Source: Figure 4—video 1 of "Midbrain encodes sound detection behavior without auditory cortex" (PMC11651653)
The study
The authors train head-fixed, water-restricted mice to lick a spout for a water reward when they hear a very short click, and image neurons in the shell of the inferior colliculus (auditory midbrain) during the task, in mice with and without lesions of the auditory cortex.

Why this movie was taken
It is an example of the raw imaging data, matching the still image in Figure 4B. A GCaMP6f-reporter mouse (Ai95D) had a Cre virus (AAV1.hSyn.Cre.WPRE) injected into the right auditory cortex; the virus crosses synapses, so GCaMP6f, a calcium indicator that brightens when calcium rises, is expressed in midbrain neurons receiving input from that cortex. Single panel, greyscale, in vivo two-photon imaging about 100 µm below the dorsal surface of the right inferior colliculus, during the task. Acquired at about 28 frames per second, played at twice acquisition speed; many file frames are repeats. Field of view 500 or 666 µm wide (which is not stated). No clock, scale bar or click/lick marks are visible in the frames supplied. Whether this mouse was lesioned is not stated.

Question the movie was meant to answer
What does the calcium signal of individual labelled neurons look like over time while the mouse performs the task?

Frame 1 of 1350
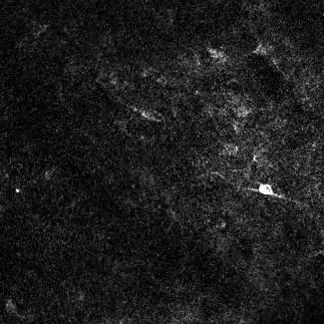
These are neurons of the inferior colliculus shell, the outer layer of the auditory midbrain, which combines ascending sound input with descending, mostly glutamatergic axons from auditory cortex [PMC8735864]. The Cre-carrying virus spread from cortical neurons down those axons and across their synapses, as this serotype does in many pathways [PMC8860993], so GCaMP6f marks shell neurons that probably receive cortical input. When such a neuron fires, voltage-gated channels let calcium in; GCaMP6f binds it and brightens within tens to hundreds of milliseconds, then fades over several hundred more as calcium is pumped out. The experiment asks when each neuron does this as the mouse hears a click, licks and gets water.

At this moment most of the labelled population is probably near resting calcium: a few somata and stretches of dendrite barely rise above the diffuse neuropil glow. One neuron stands out, its soma bright around a small darker centre, probably the nucleus, from which GCaMP6f is normally excluded, with thin dendrites leaving opposite sides. It may be firing, or it may simply hold more indicator or a higher resting calcium; only change over time can separate these. The dark band near the faint upper processes is probably a blood vessel, which contains no indicator and shadows tissue beneath it.

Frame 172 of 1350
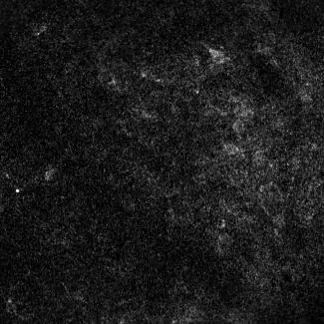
The bright neuron stops firing and falls back to near resting calcium, which settles the earlier question: its brightness was mostly a calcium rise, not simply extra indicator. It dims, regains its full level for a while, then drops within a few frames to a faint trace. Much later it flares once more, soma and dendrites together and almost as bright, and has cleared by the current frame. So it fires in separate bouts.

In the gap between those bouts, a lone neuron far from the cluster, near a small bright spot, flares with its process lit and then smoulders at a lower level. Around its peak a third neuron, in the middle of the cluster, lights up briefly with radiating dendrites, as expected if somatic spikes spread back into them or strong synaptic input opened calcium channels there. Most neighbours stay dim, so activity is sparse and staggered. Whether clicks, licks or reward drove these events cannot be read without task markers.

The tissue probably shifted in depth during the first neuron's early dip, because a diffuse soma at the field edge appeared while the bright spot dimmed. That cannot explain the later silence, when the surrounding structures look as before.

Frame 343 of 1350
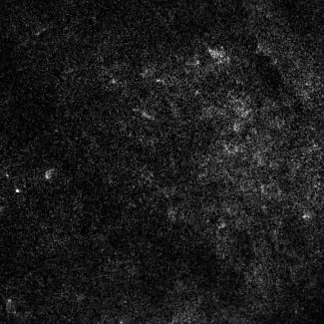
The two most active neurons keep taking turns. The neuron that was bright at the start fires two short, strong bouts early in the interval, each lighting its soma and dendrites within a few frames and clearing soon after, then stays near resting calcium. The lone neuron behaves differently: it fluctuates at a low to moderate level for most of the time, as expected from irregular spiking, and dims whenever the other flares. It then produces its two largest rises late, once the other is silent, with a short process visible, and has partly faded by the current frame. The larger peaks probably reflect more spikes packed closely together.

This turn-taking may mean that the two cells prefer different moments of the behaviour, or that one is inhibited when the other fires. The bright spot beside the lone neuron barely changes, which argues against focus or laser power as the cause.

The neuron in the middle of the cluster shows only small rises, and another faint soma flickers once, so the rest of the labelled population stays quiet. The neuron beside the vessel shadow stays moderately bright throughout, suggesting steady firing or simply more indicator.

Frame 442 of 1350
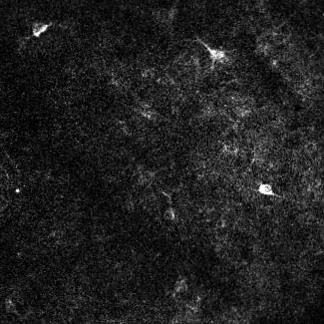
Activity now overlaps across several neurons, where earlier they took turns. At first the turn-taking continues: the neuron bright at the start fires a short bout, then the lone neuron fires again in bursts. During the last of these the neuron in the middle of the cluster flares abruptly with its radiating dendrites lit, repeating their earlier pairing.

Once the lone neuron has fallen to background, the neuron bright at the start goes from near background to intensely bright and stays so, its nucleus dark and thin processes lit. That abrupt rise with a held plateau suggests a burst followed by continued spiking, or slow calcium clearance after a large load. While it stays high, a distant neuron on the far side of the field brightens in steps, and the neuron beside the vessel shadow suddenly flares into its dendrites. The latter was therefore not already at its calcium ceiling, though its steady baseline remains unexplained.

A fainter soma with a forked process and another near the field edge also appear at the end. Shared sound, movement or reward input could produce this overlap, but so could chance. Slight tissue movement, perhaps from licking, may help reveal the fine processes, but hardly explains the large, staggered somatic rises.

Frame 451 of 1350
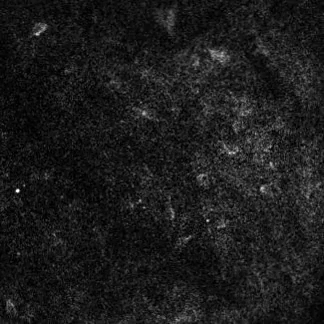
The overlapping bout is ending: the three neurons that were active together all lose signal within a few frames, as expected if firing stops and pumps and exchangers clear calcium. The cluster neuron falls fastest, from an intense ring around its nucleus to a faint patch. If that drop is calcium, it favours sustained spiking over slow clearance as the cause of its earlier plateau. The distant neuron fades more gradually, keeping its soma outline, while the neuron beside the vessel dims, partly recovers, then dims again without its bright dendrite, perhaps after a few extra spikes.

A shared input switching off could explain this joint decline. But a diffuse process near the edge of the field and a faint ring-shaped soma in the cluster become clearer as the others fade, so the brain may also have shifted slightly in depth, perhaps during licking. The unchanged bright spot argues against a drop in laser power. Movement may therefore matter more here than my last note allowed.

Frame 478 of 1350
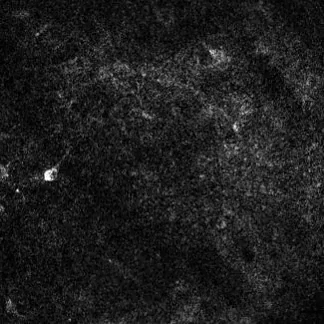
The lone neuron away from the cluster, after a quiet spell, appears to fire again. Its soma is barely above background for most of this interval, then flares within a few frames, with a darker centre and a thin dendrite lit. A rise this abrupt suggests a tight burst of spikes opening calcium channels, probably in the dendrite too. A neighbour at the field edge and a diffuse band of fine processes brighten with it, so this moment may reflect input shared by several labelled cells, perhaps from sound, licking or reward. Meanwhile the distant neuron finishes its slow decline, as expected when calcium is cleared after firing stops.

Movement probably contributes: the bright spot I used as a stable reference dims just as the neuron flares, and other fine structures change, so that spot is a weaker control than I assumed. A small depth shift could reveal the fine processes, but it seems less likely to explain the whole somatic flare, since the soma was already faintly visible there.

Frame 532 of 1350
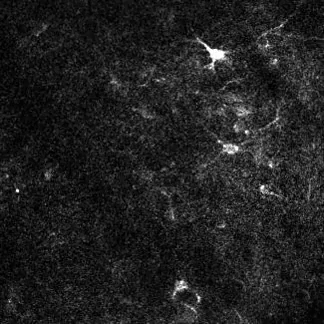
Several labelled neurons now raise calcium together, in the most widespread joint response so far. The neuron beside the vessel shadow, only moderately bright throughout the interval, flares so strongly that its nucleus can no longer be made out, and its dendrites fill with signal. A second neuron, in the lower part of the cluster and faint until now, lights up around its nucleus with long processes on both sides. Smaller somata join, as does a cell far from the cluster whose processes curve around a dark gap, perhaps a vessel. The neuron that held the earlier plateau begins to rise too. This suggests a shared drive, such as the click, licking or reward, causing near-simultaneous spiking, with calcium also entering dendrites.

The lone neuron behaves differently: it stays active, dims, recovers, then falls as the others rise. It may lack that drive or be inhibited, or its bout may simply have ended. Fine processes that appeared briefly elsewhere beforehand could reflect slight movement. Movement may reveal some of the dendrites now, but the neuron beside the vessel and a dimmer soma nearby keep their places, so a depth shift is unlikely to explain the large flare.

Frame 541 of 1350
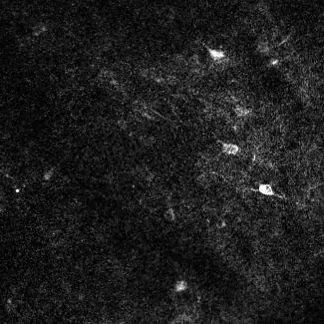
The joint response breaks into a sequence: neurons that rose together now peak and decline at different times. The long-branched neuron low in the cluster climbs further, its nucleus briefly masked and several radiating dendrites lit, then falls within a few frames to about its starting level, as expected after a short burst. A smaller soma with a forked process brightens and fades alongside it. The neuron beside the vessel shadow and the cell curving around the dark gap decline more slowly, keeping their somata visible.

The neuron that held the earlier plateau does the opposite, building up to a strong signal with a process on each side and holding it while the others fade. This could reflect a later input or longer firing, so a shared drive may set off spiking without fixing its duration.

Dendrites fade before somata, probably because thin processes, with more membrane per volume, clear calcium faster: three frames after its peak the long-branched neuron keeps about 70% of its somatic rise but only about 40% of its dendritic rise. A small depth shift could also hide dendrites, but these somata keep their places and change in opposite directions.

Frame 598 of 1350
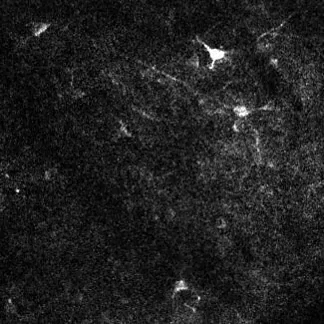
A second joint response begins after two waves of aftermath, and part of the same group takes part. First the neuron beside the vessel shadow and the forked neuron fire again briefly, while a small soma beside the vessel peaks with them. Then the distant neuron brightens strongly with its processes and fluctuates for as long as the plateau neuron stays high, and the two fade together. This pairing, also seen during the earlier plateau, suggests shared drive.

After a short quieter spell the neuron beside the vessel shadow recovers in steps and flares into its dendrites. The cell curving around the dark gap relights with it, after one bout of its own in between. The neuron in the middle of the cluster joins with several radiating processes, and the distant neuron brightens again more weakly. The long-branched neuron that joined the first response stays dark. Such repeated pairing makes chance overlap less likely and favours a recurring shared input, perhaps sound, licking or reward, that recruits a partly different set each time.

The plateau neuron does not rejoin, so it probably depends on different input or is refractory or inhibited. A depth shift could reveal some of the fine processes that appear now, but the large flares occur in somata that keep their places.

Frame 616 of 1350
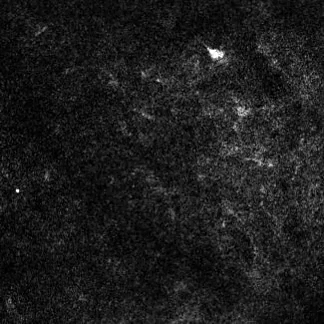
The second joint response is ending, and again its members recover at different rates. The cell curving around the dark gap drops out first: its curved process is lost almost at once and its soma sinks to a faint haze. The central cluster neuron loses its side dendrites early while its soma declines slowly, repeating the earlier dendrite-before-soma order. The neuron beside the vessel shadow holds its strong signal longest, then its soma dims and its dendrites shorten or vanish only at the end. Continued spiking or a larger calcium load could explain this delay; near-saturated indicator would also hide the start of a decline.

The distant soma, which had brightened again with the others, fades to a thin streak, so its bout is probably ending too. Meanwhile a small site below the central cluster neuron brightens briefly as the others fall, then a thin process appears beside it. This may be local dendritic calcium, but a slight depth shift could also explain it and some lost processes.

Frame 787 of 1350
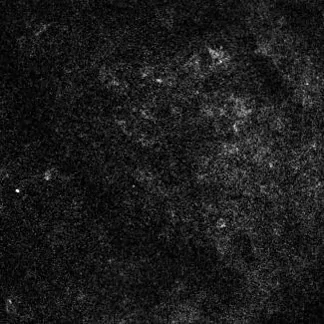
Labelled neurons now alternate in two sets. As the neuron beside the vessel shadow falls to its moderate baseline after one last rise, the plateau neuron becomes intensely bright around its nucleus and holds that level, while the distant neuron flares with it more than once. Both fall, and the neuron beside the vessel and the central cluster neuron then rise together again, with brief help from the distant soma. The lone neuron follows with a strong bout of its own. As it fades, the plateau neuron returns for a second long plateau, again joined by the distant neuron, and both have faded to background by the current frame. A last small rise in the vessel and central neurons comes between that and the present near-quiet.

The plateau neuron and the lone neuron have still not been strongly active together, so they may be driven by different task events or states, or one may be inhibited when the other fires. In another study of the mouse inferior colliculus shell, running raised activity in some neurons and lowered it in others [PMC6769006], so body state is a candidate here. A small depth shift is a weaker explanation, since the baseline somata and the bright spot look alike in both phases.

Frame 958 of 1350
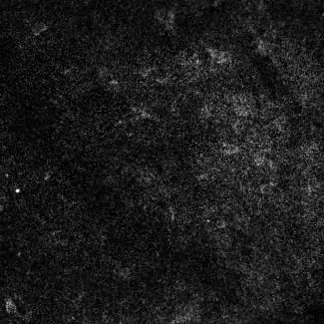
The labelled population stays near resting calcium for most of this interval, so its joint responses are separated by real pauses. Perhaps this is a gap between clicks or licks, but nothing in the movie marks one. The plateau neuron is the clear exception: it flares early with its dendrite lit and clears soon after, then fires a second, slightly smaller bout well into the interval, as expected after short bursts. No other large soma flares with it. The lone neuron smoulders at a low to moderate level, brightest just before the first of those bouts, so these two cells still avoid each other.

The neuron beside the vessel shadow holds its moderate level through most of the quiet. Calcium left over from its last bout should have cleared, so extra indicator, higher resting calcium or low steady firing fits better. By the end it looks dimmer and blurrier, while a faint patch beyond the cluster and a soma at the far corner are clearer, so the tissue has probably shifted in depth rather than become more active there.

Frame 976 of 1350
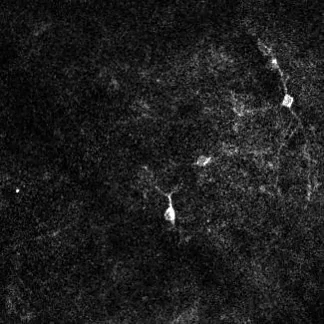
The quiet spell ends as three labelled neurons raise calcium one after another. A neuron at the edge of the vessel shadow, not clearly active before, begins first: its soma emerges slowly as a faint ring around the nucleus, then brightens sharply by the current frame, with long dendrites lit in both directions. The neuron with a forked dendrite, which also took part in the first joint response, goes from barely visible to intense between neighbouring views, soma and fork together, as expected if a tight burst of spikes opens calcium channels in both. A third soma between them follows as the forked neuron holds its signal.

The close timing fits a returning shared input, perhaps click or lick related, with the stagger reflecting different spike counts or recruitment. The usual partners, beside the vessel shadow and in the middle of the cluster, do not join. The slow start may be partly a depth shift, since the soma at the far corner fades meanwhile and the neuron beside the vessel shadow is dimmer than usual. The later flares are harder to explain that way: the bright spot and a dim ring-shaped soma nearby keep their places.

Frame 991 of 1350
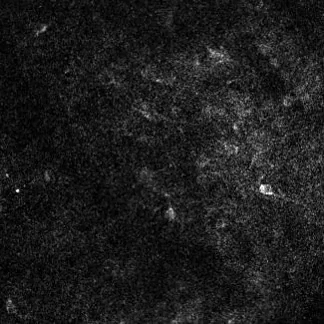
The three-neuron response now ends one cell at a time, as expected if each stops firing on its own schedule and then clears calcium. The soma between the other two fades first, having joined last, so it probably fired only a few spikes. The forked neuron loses its outer branches early while its soma dims more slowly, again dendrites before soma. The neuron at the edge of the vessel shadow holds its signal longest, then loses its dendrites, shrinks to a ring around the nucleus and nearly vanishes.

As these cells fall, the plateau neuron, silent through their response, flares around its dark nucleus with a thin process lit. It may receive a later task-related input, or be released from inhibition.

The neuron beside the vessel shadow sharpens back toward its usual level and background structures change, so the tissue is probably returning in depth. However, the three cells decline at different times while keeping their places, so a shift alone explains their collapse poorly.

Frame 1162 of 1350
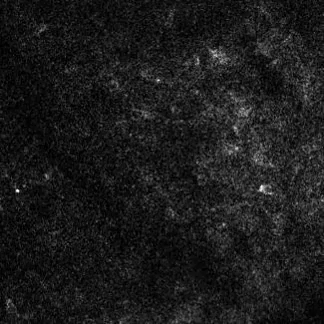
The labelled neurons relay activity from cell to cell, then give a joint response. Soon after the plateau neuron dims, the long-branched neuron low in the cluster flares so strongly that its nucleus is masked and its dendrites fill, then clears within a few frames. The forked neuron fires again with it, and the neuron at the vessel edge a little later. The plateau neuron follows with two bouts. Next a soma at the far corner flares twice with its process, a small soma not seen before lights once, and the lone neuron fires a strong bout.

As the lone neuron fades, the plateau neuron flares again with long dendrites lit. The small soma beside the vessel and the distant neuron rise a few frames later, the neuron beside the vessel shadow then flares abruptly, and the central cluster neuron follows as the others decline. A shared click-, lick- or reward-related drive could recruit them in this order. By the current frame the plateau neuron's dendrites are dark while its soma still glows, again dendrites before soma.

A depth shift probably reveals the diffuse soma at the field edge partway through, but the large flares occur in fixed places.

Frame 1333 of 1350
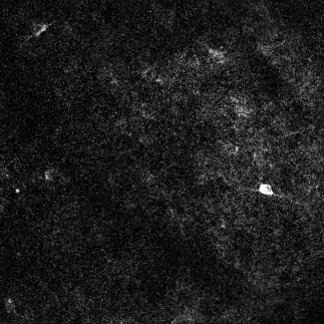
The lone neuron and the plateau neuron fire in repeated alternation. The plateau neuron flares again soon after its joint response and clears; the lone neuron then brightens with a thin process, dips and rises a second time. The plateau neuron fires next, then the lone neuron more weakly, and the exchange runs through another cycle before the plateau neuron flares at the current frame, its soma nearly filled around a small darker centre and its dendrites lit. At each handover one cell has largely cleared its calcium before the other peaks. This could come from inhibition between their circuits, or from opposite tuning to phases of the behaviour such as waiting and licking; nothing in the movie reports which.

The distant soma brightens with several of the plateau neuron's bouts, including this one, so their pairing is now hard to put down to chance. The central cluster neuron shows small rises during several of the lone neuron's bouts.

The neuron beside the vessel shadow stays moderately bright and does not join. With it and the bright spot steady, a depth shift may explain the transient fine processes but hardly the large somatic flares.

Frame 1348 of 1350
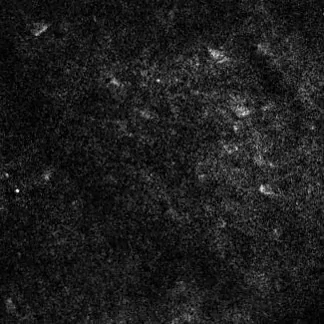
The cluster neuron has stopped firing, or nearly so, and is clearing the calcium from its burst. Its soma holds its peak briefly with dendrites still lit, then loses signal quickly and fades more slowly to a dim, uneven remnant. The early hold could be a few last spikes, or a signal near the top of the indicator's or display's range. The later slowing fits pumps and exchangers working on a shrinking load, together with calcium coming off GCaMP6f. The dendrites again fade ahead of the soma, leaving only a trace on one side.

The distant soma loses its thin process but dims only modestly and unevenly. The two cells may thus share a trigger without sharing a time course, though a higher baseline in the distant soma would look similar.

No new large flare follows. Faint somata in the neuropil near the vessel become slightly clearer at the end, which could be weak activity or a small depth shift. The steady bright spot and fixed soma position make movement an unlikely cause of the cluster neuron's decline.

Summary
Neurons in the shell of the inferior colliculus combine ascending sound input with descending auditory cortex input. Here GCaMP6f marks cells that probably receive that cortical input. It brightens when spiking lets calcium in and fades as calcium is cleared. Times are frame numbers, because the acquisition time of each file frame is uncertain.

The neuron bright at frame 1 is the most active cell. It fires about twenty bouts, some short (133, 178, 214, 808, 880) and some held as long plateaus (397–445, 535–580, 631–676, 718–760), and is fading from its last at 1348. A lone neuron far from it fires mostly in the gaps (112, 316, 478–523, 709, 1111, 1195–1219, 1315). Other cells flare less often. Joint responses occur near 532–547, 598, 703 and 1138, each recruiting a partly different set, and members recover at different rates. A mostly quiet spell (787–958) ends when three other neurons rise one after another (973–979), followed by a strong flare of the long-branched neuron at 1000.

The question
The movie answers this partly. It clearly shows the form of the signal: individual somata sit near background, flare within a few frames, often with their dendrites, and then fade at different rates. Some cells fire repeatedly and others only once or twice. The neuron beside the vessel shadow keeps a moderate baseline between flares, which could be steady firing, more indicator or higher resting calcium.

The link to behaviour is not answered. Without click, lick or reward marks, no event can be tied to the task. Sideways movement is negligible, but depth shifts (about 43–55, 445–470 and 940–1075) reveal some faint somata and dim the vessel neuron. The brightest somata reach the display's ceiling, so their peaks are understated. The movie cannot show any lesion effect.

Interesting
1. The neuron bright at frame 1 and the lone neuron almost never fire together: both are high in 2 of 450 sampled frames, where independent firing would give about 31, and shifting one record in time never gave fewer than 13. Depth-sensitive structures look the same in both phases, so a depth shift is unlikely. The pattern is fairly sure for this recording, its cause unknown. Elsewhere in the shell, running raises some neurons and lowers others [PMC6769006]. Align many trials to click, lick, reward and movement, and test for inhibition by silencing each input.

2. Cells form loose subgroups. The vessel neuron rises with the cell curving around a dark gap (532, 598, 703; correlation 0.65) and with the central cluster neuron (598, 703; 0.51), while the distant neuron follows the plateau neuron (550–577, 640, 745, 1138; 0.59). The long-branched neuron joins only at 535. Confidence is moderate, given few events. Repeat over many trials, with and without cortex.

3. Dendrites darken before somata (538, 616, 985, 1006), even when each is scaled to its own peak: six frames after the peak at 1000 the long-branched neuron keeps about 35% of its somatic rise and 15% of its dendritic rise. The order is fairly sure, though clipped somata exaggerate it. Thin processes may clear calcium faster, or spikes late in a bout may invade them less. Use unclipped volumetric imaging that follows both compartments.

